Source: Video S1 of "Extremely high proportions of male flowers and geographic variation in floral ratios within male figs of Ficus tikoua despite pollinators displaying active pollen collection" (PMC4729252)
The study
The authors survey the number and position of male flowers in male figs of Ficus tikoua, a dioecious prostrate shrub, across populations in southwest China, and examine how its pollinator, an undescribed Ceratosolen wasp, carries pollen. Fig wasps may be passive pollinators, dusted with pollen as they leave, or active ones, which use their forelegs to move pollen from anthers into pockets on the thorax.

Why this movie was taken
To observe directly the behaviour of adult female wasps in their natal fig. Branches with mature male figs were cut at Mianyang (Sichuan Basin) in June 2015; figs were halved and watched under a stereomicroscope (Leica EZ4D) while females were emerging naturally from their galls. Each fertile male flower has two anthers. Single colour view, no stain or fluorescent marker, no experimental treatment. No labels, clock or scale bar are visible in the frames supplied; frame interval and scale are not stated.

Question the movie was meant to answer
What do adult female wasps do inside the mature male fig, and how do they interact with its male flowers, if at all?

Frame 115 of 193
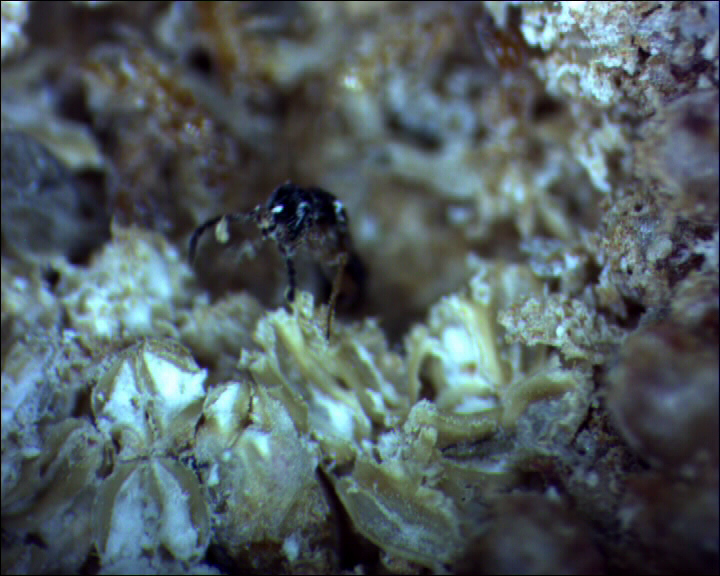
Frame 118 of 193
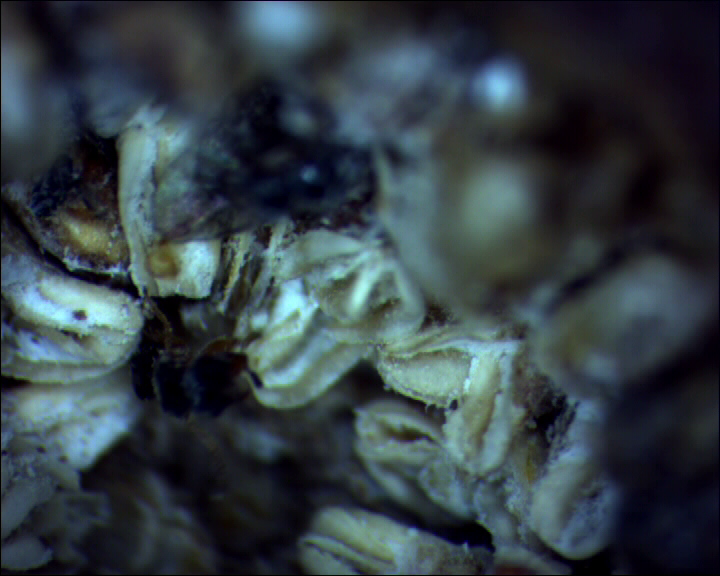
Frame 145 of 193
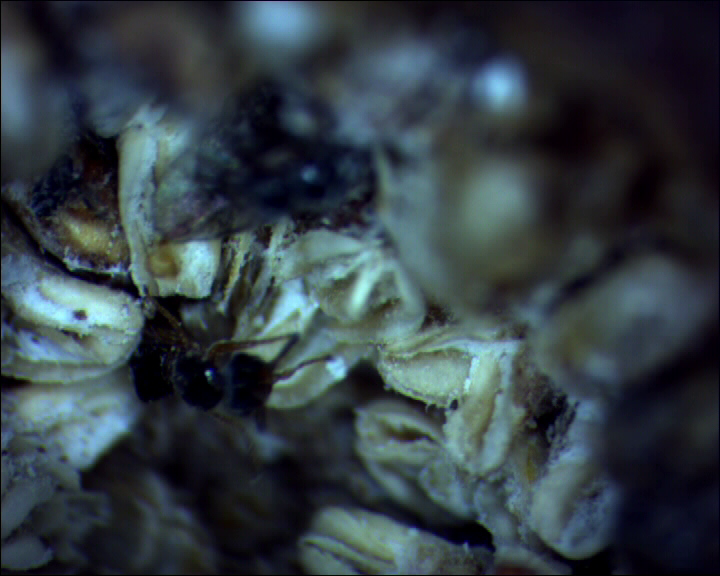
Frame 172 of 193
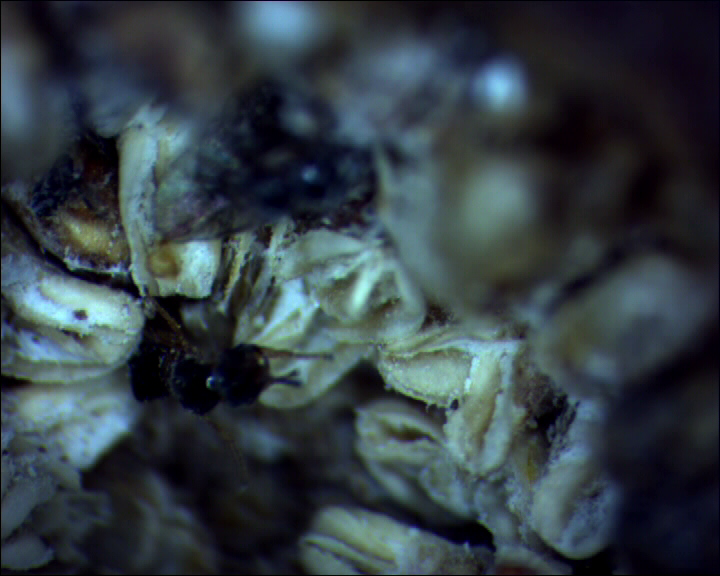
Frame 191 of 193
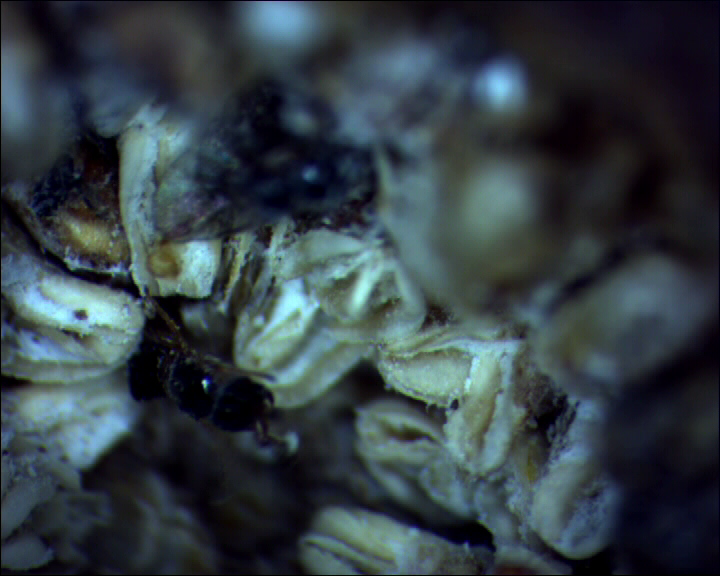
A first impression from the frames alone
The clump is drawn toward the body, and dark appendages come back without an obvious load. Frames: the clump is held out at 145, cannot be seen while the appendages are tucked at 153, and a dark appendage points forward without an obvious clump at 163. A faint pale blur near the limb tips at 158 leaves open that some material stayed outside. Inference: the order of lift, retraction and return fits a pocket-loading cycle, but wiping on mouthparts, loss or hiding behind the head fit as well. The decisive place is hidden.

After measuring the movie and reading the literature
Fig wasp pulls a pale clump out of sight
In one filmed instance a female fig wasp pulls a pale, pollen-like clump toward her head and it goes out of sight, but the seemingly empty limb that follows is probably an antenna and a pale lump appears on a limb again later, so the film does not show the clump being stored.

Actively pollinating fig wasps take pollen from anthers and pack it into pockets under the thorax before leaving the fig. The decisive test here, a view of the underside or a pocket count before and after, cannot be run on this film. What follows concerns one retraction by one female.

The first half of the finding holds. A pale clump is clear in four of four pictures (137, 141, 145, 149; 283 to 364 pixels above background), at the tip of a thin brown limb that looks like a foreleg. In one step, 145 to 149, it moves about 35 pixels toward the head. It is not detected in any of the ten pictures from 153 to 187. Pasting the clump back into those pictures shows how far this goes: found in 581 of 600 trials at full brightness but only 275 of 600 at half. An equally bright clump in front of the head is excluded; a shaded one is not. Each picture is repeated three or four times, so the disappearance falls in one unsampled gap.

The second half fails as evidence. The dark limb pointing forward at 160-164 is blunt, with a pale elbowed base, and as dark as the limb lying beside the clump-bearing one earlier. It is most likely an antenna, judged by colour and shape; widths did not separate the two. An antenna without pollen says nothing about an emptied foreleg. At 191 a pale patch appears on a thin bent limb tip, at a spot that was dark in the other nineteen pictures. It may be the same clump or a new one, and it is dimmer. In the first female a thin limb goes up under the head and comes down with its tip still pale after three swings, although that paleness could belong to the leg.

The likeliest account is ordinary pollen collecting, which the authors report from 15 figs citing this video; their micrograph shows pollen in the pockets. I put entry of this clump into a pocket at about 0.4. Retention on the leg, wiping on the mouthparts and loss all remain open.

All four figures were opened; only Figure 4 bears on pockets. Supplement text was read, its pictures could not be displayed. The other movie cannot test repetition. The source paper is the nearest known work; other papers opened state pocket loading in general. What remains new is a small correction: the 'unloaded' limb should not be counted as a leg that gave up its load.

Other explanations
1. Kept on the limb out of sight and shown again at 191 (about 0.25). For: new 249 px patch on a thin limb tip in 1 of 1 late picture where a limb extends below the head with a pale tip; female 1's tip stays pale. Against: dimmer (0.40), no traceable continuity, may be the other leg or a new load; at 187 no patch.
2. Wiped on mouthparts or groomed off (about 0.2). For: movement is toward the front of the head; debris hangs on female 1's antenna. Against: no contact resolved.
3. Dropped (about 0.1). For: unsampled gap 149-153. Against: no new stationary bright spot in front of the head in 153-187; the three spots found (at 170,320; 208,382; 173,407) lie on or behind the body, one also present before the retraction. A fall out of focus would be missed.
4. Artefact (below 0.03). Four independent pictures, no drift, cut at 118 well before; repeats affect timing only.

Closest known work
PMC4729252 (source, opened in passages) is nearest: same movie, same behaviour in general terms, no single load followed. PMC13164637 (opened in passages): states that active agaonid females collect pollen from anthers and store it in thoracic pockets, citing Galil and Eisikowitch 1969 and Ramirez 1969 (neither opened); it studies pollen cells, in other species. PMC3900511 (opened in passages): states active collection and storage across 17 actively pollinated figs; no movement sequence. What is left as new: only the frame-level detail of one retraction, and the correction about the antenna; no new biology.

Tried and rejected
Limb width as an antenna/leg criterion: not separating, rejected. Body size as a ruler: mask merged with dark background, so no micrometres or grain numbers. Median difference: biased by appendages, replaced by leave-one-out maximum. Implant control showed the test is blind to about half of half-brightness clumps. Supplement pictures could not be opened. No times in seconds, as the frame rate is unknown. Six searches gave no frame-level description of pocket loading in openly available papers.

